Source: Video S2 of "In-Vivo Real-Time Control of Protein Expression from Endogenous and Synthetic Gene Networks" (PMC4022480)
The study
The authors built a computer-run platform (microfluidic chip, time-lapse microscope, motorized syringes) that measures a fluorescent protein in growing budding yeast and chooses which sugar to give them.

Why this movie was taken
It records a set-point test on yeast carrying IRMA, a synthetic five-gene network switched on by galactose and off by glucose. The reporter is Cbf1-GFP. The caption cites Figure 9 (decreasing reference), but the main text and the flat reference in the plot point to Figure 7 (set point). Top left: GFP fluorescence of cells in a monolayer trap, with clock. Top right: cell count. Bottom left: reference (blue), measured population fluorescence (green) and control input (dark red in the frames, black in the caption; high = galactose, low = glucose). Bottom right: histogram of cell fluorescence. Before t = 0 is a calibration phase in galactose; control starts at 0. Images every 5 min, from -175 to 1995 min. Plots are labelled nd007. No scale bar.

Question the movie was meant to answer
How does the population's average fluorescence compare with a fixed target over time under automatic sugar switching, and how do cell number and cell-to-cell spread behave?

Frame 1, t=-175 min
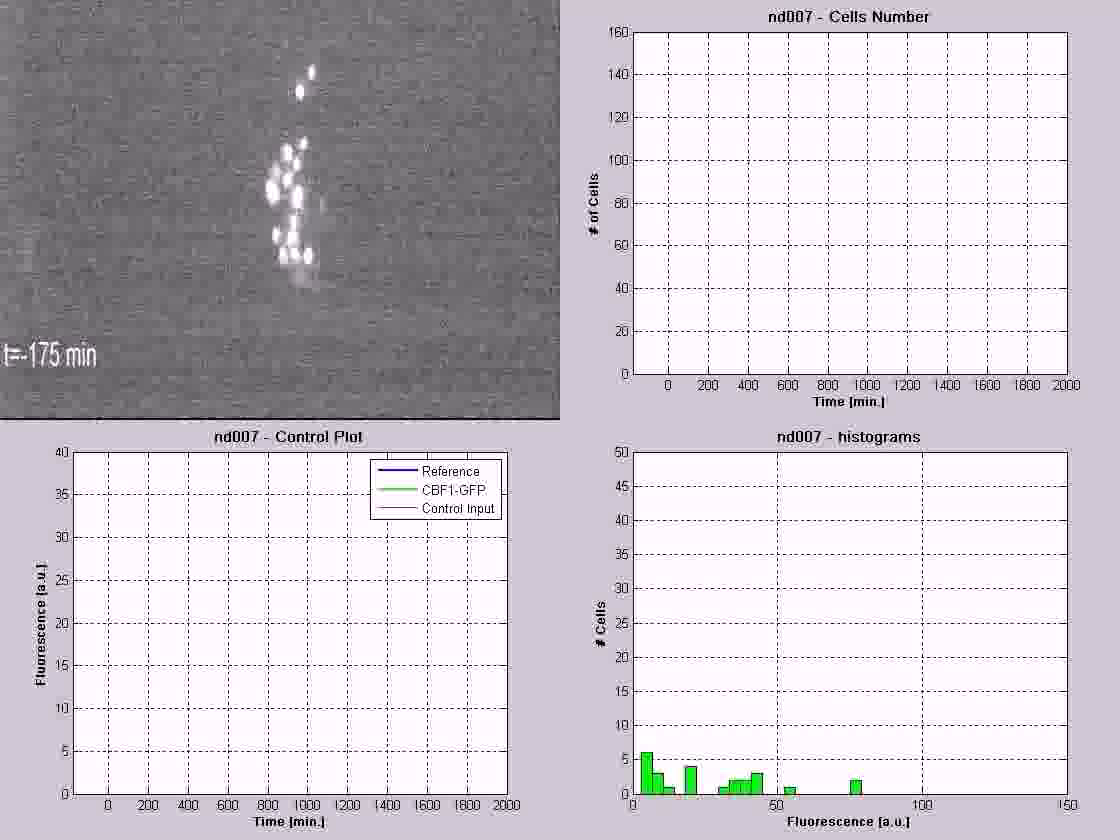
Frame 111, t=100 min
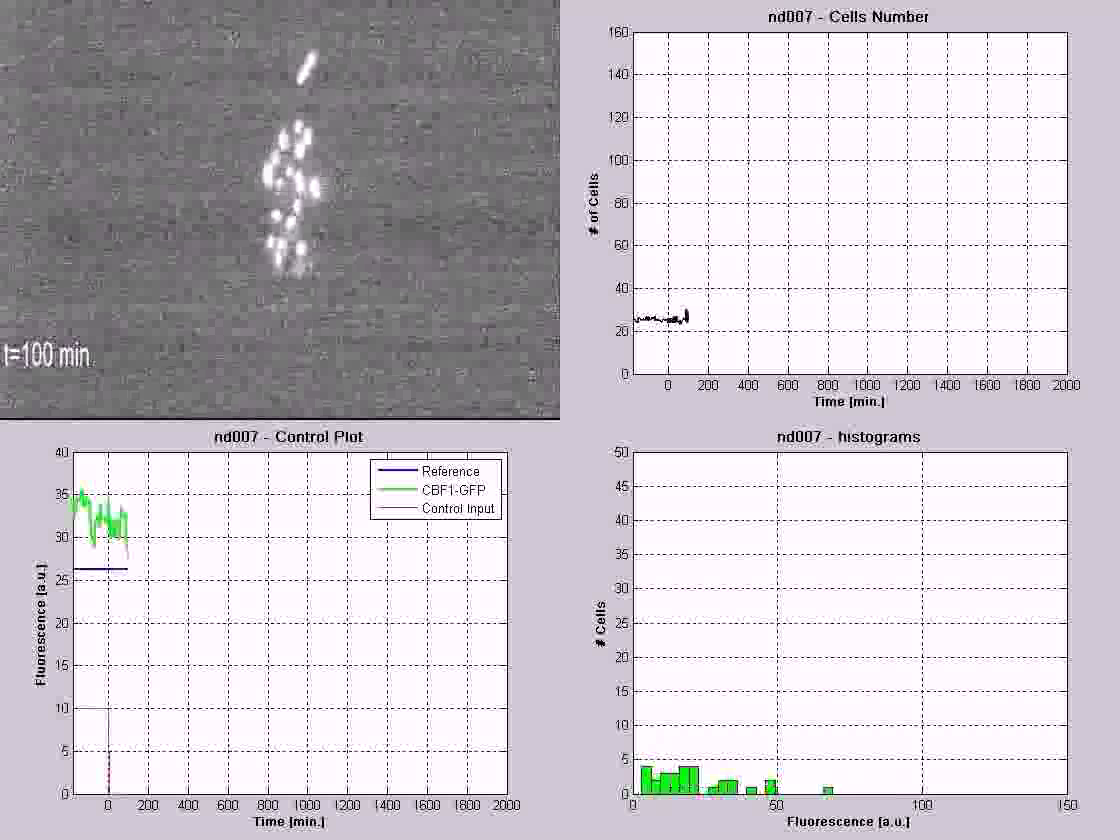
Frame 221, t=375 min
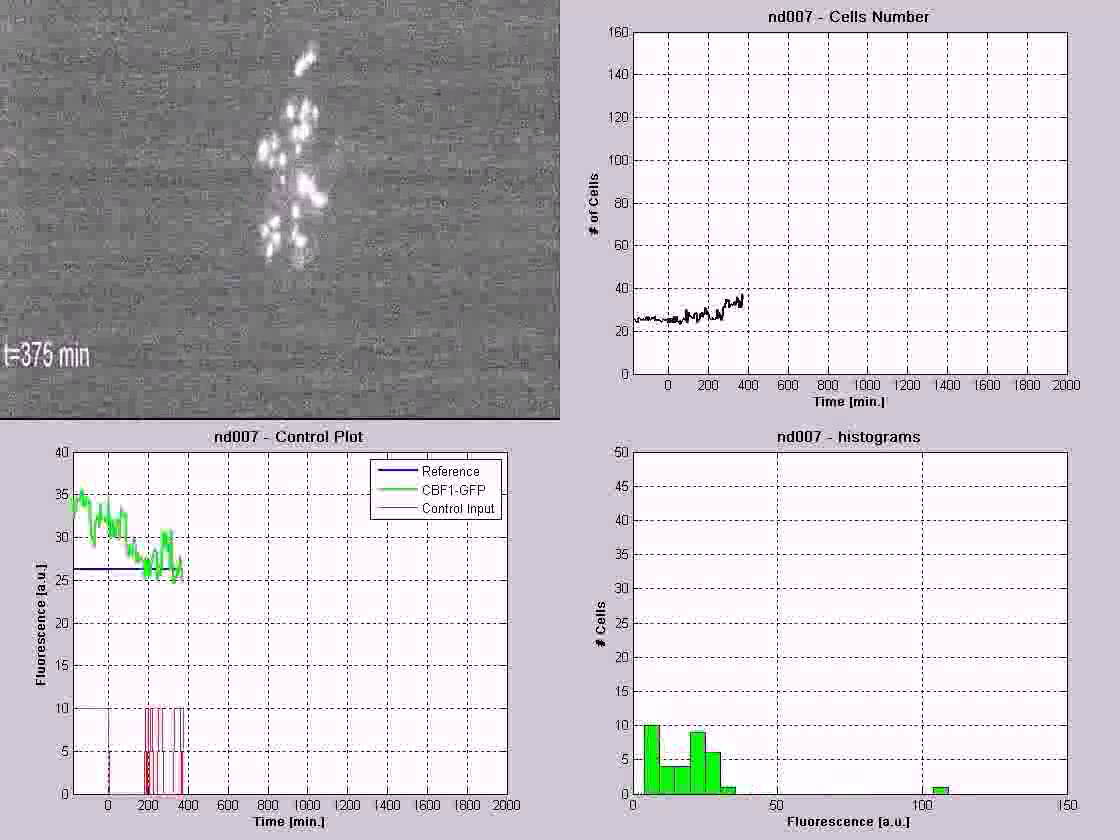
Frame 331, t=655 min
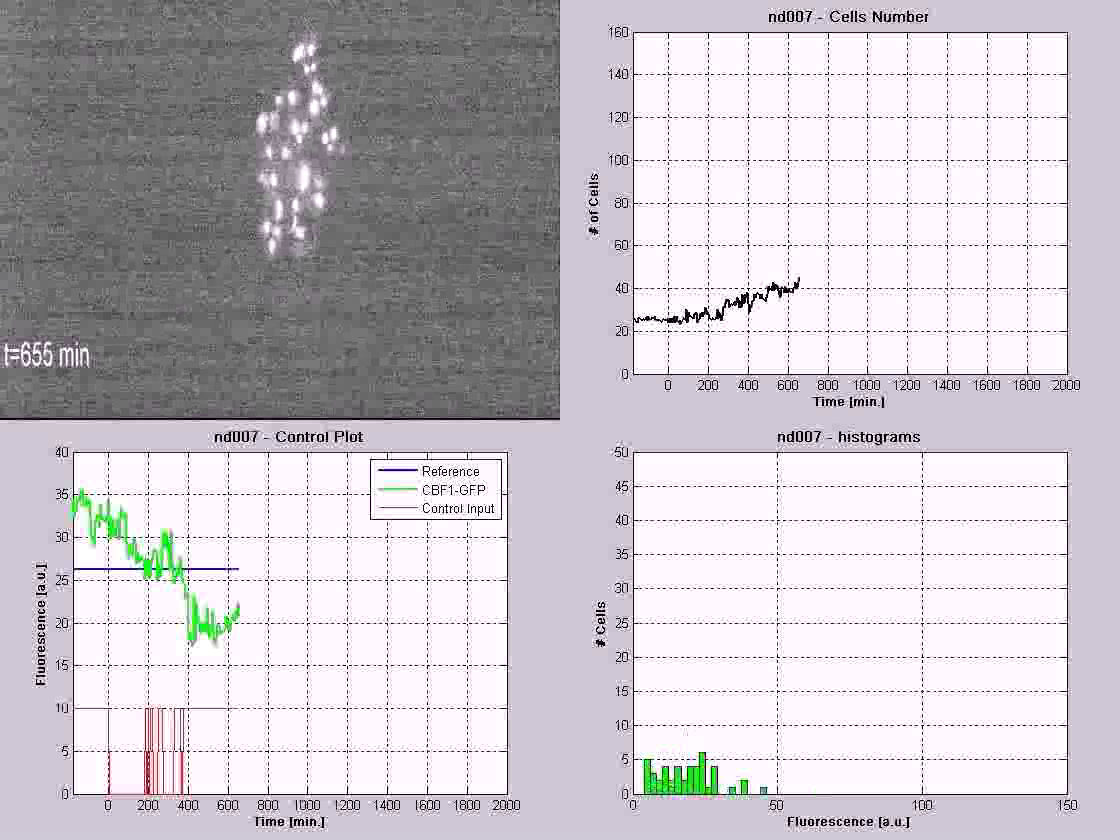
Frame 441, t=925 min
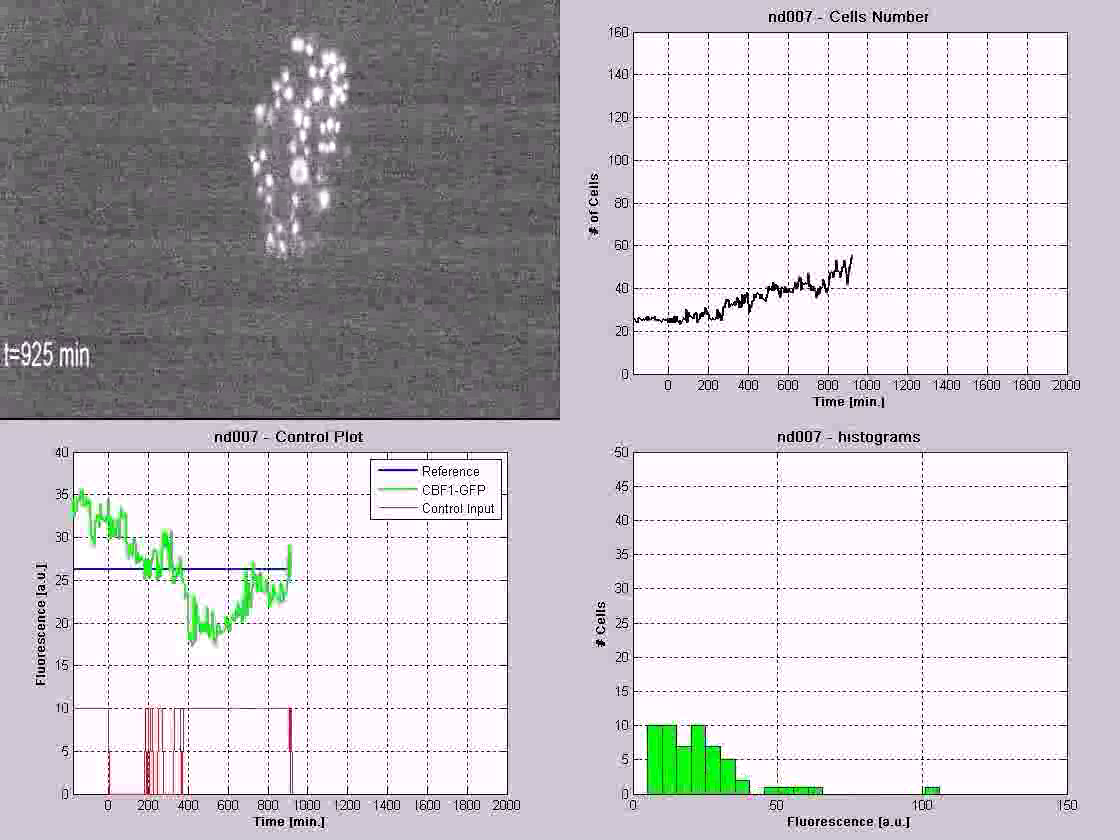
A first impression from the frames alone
A dim subpopulation exists while cell number is flat, so recent births cannot be its main source. About a quarter of roughly 25 counted objects lie below 10 units in calibration galactose, and the count stays near 25 for about five hours. HO is known to be restricted in daughters through Ash1, but almost no new daughters appear here. The early dim group may instead be IRMA-off, arrested or dead founders, or false objects. This weakens the notes' idea that later dim objects are mainly young daughters.

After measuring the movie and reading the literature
Dim early yeast objects: buds or counting errors?
About a quarter of the objects counted in the young yeast colony are dim while the count stays flat, but six glowing spots split in that time, so a flat count does not mean no divisions, and the dim objects may be buds without nuclei or wrongly counted objects.

The dim class cannot be identified from this movie: there is no bright field, and the best available substitute test came out negative. If dim objects were buds receiving nuclei, their number should drop at each spot division. It dropped after 3 of 6, no better than chance (P=0.28).

The observation itself is confirmed. In 63 of 63 time points, 18.5-36% of about 25 counted objects lie below 10 units, and the count is nearly flat.

The inference is only partly right. About eight dim objects are present before any split is seen, so daughters born during the movie cannot be their source; daughters born earlier are not excluded. But a flat count does not mean almost no daughters. Six Cbf1-GFP spots lengthen and resolve into two between t=-130 and 95 min, and spot number rises in 36 of 36 detector settings. These are probably dividing nuclei, although no nuclear marker proves it. The count is therefore not a count of nuclei.

The leading reading, about 45%, is that large attached buds are counted before they receive a nucleus, which enters late in bud growth (PMC8627559). In its favour, spots rise by two and dim objects fall by two up to t=75 with the total unchanged, and the pixel-pooled mean exceeds the per-object mean, as expected if dim objects are small. Against it stand the failed event test, no significant decline in dim number during calibration, no frame-to-frame coupling, and the lack of an early match in Video S1 (weak comparison). Figure S9 also shows the segmentation leaving several small buds uncircled, so only large ones could contribute.

Almost as likely, about 35%, are false, duplicate or non-living objects. Figure S9 circles a refractile body and draws overlapping circles in another field. In this experiment one diffuse patch without a spot lasts over five hours, and an isolated dark dot lies beside the colony in Figure 7. That accounts for about two of eight objects. Weakly expressing founders remain possible, about 12%.

The paper plots count and CV (Figure S16) and standard deviation (Figure S15), but the passages searched do not discuss a dim class. The finding says little about Ash1 or daughter-specific HO repression. Its use is a caution: the count and spread depend on what the software calls a cell. The original phase-contrast frames with bud-to-mother assignment would settle it.

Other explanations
1. False, duplicate or non-living objects: about 35%. FOR: Figure S9C circles one bright refractile body unlike the dark cells and shows overlapping double circles (another field); Text S1 puts sensitivity first; Figure 7 insets show an isolated dark dot beside the colony; one diffuse spotless patch persists from t=-150 to 185 min. The persistence of the dim number through calibration fits. AGAINST: these identify about two candidates, not eight; it does not predict the dip in dim number.
2. IRMA-off or weakly expressing live founders: about 12%. FOR: persistence. AGAINST: cells were pre-grown in galactose. Dim nuclei cannot be excluded at this image quality.
3. Daughters born before the movie with HO repressed by Ash1: about 5%. Products of all six splits are visibly fluorescent, but inherited protein could explain that, so this is weak evidence. Swi5 is a cell-cycle-independent mutant here.
The remaining about 3% is left for unlisted causes. A mixture is plausible.

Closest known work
PMC8627559 (opened, passages), nearest: the budding yeast nucleus enters when the bud is near maximal size. Same: a large bud can lack nuclear signal. Differs: no histogram or controller readout. Left as new: only the unproven possibility that such buds enter this paper's count.
PMC7641740 (opened, passages): HO expressed in mothers, repressed by Ash1 mainly in daughters. Same promoter; no dim class in an IRMA colony.
PMC4022480 (source, opened): plots count and CV, no dim class discussed.
Abstracts only: PMC2756959 (Ace2 and Ash1, G1 control), PMC10371227 (bud segmentation), PMC5293160 and PMC8373380 (variable or bimodal GAL induction).

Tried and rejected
Event-triggered drop in dim number: not found, 3 of 6, P=0.28. Frame-to-frame coupling of dim and spot number: none. Spot-count thresholds: 36 settings, trend stable, absolute number not, so the sum of spots and dim objects is not used as proof. Gain-boosted views to see dim objects directly: glow merges them. Exact S1 histogram counts: bars too thin early. Phase insets in Figure 7: too coarse to score buds.

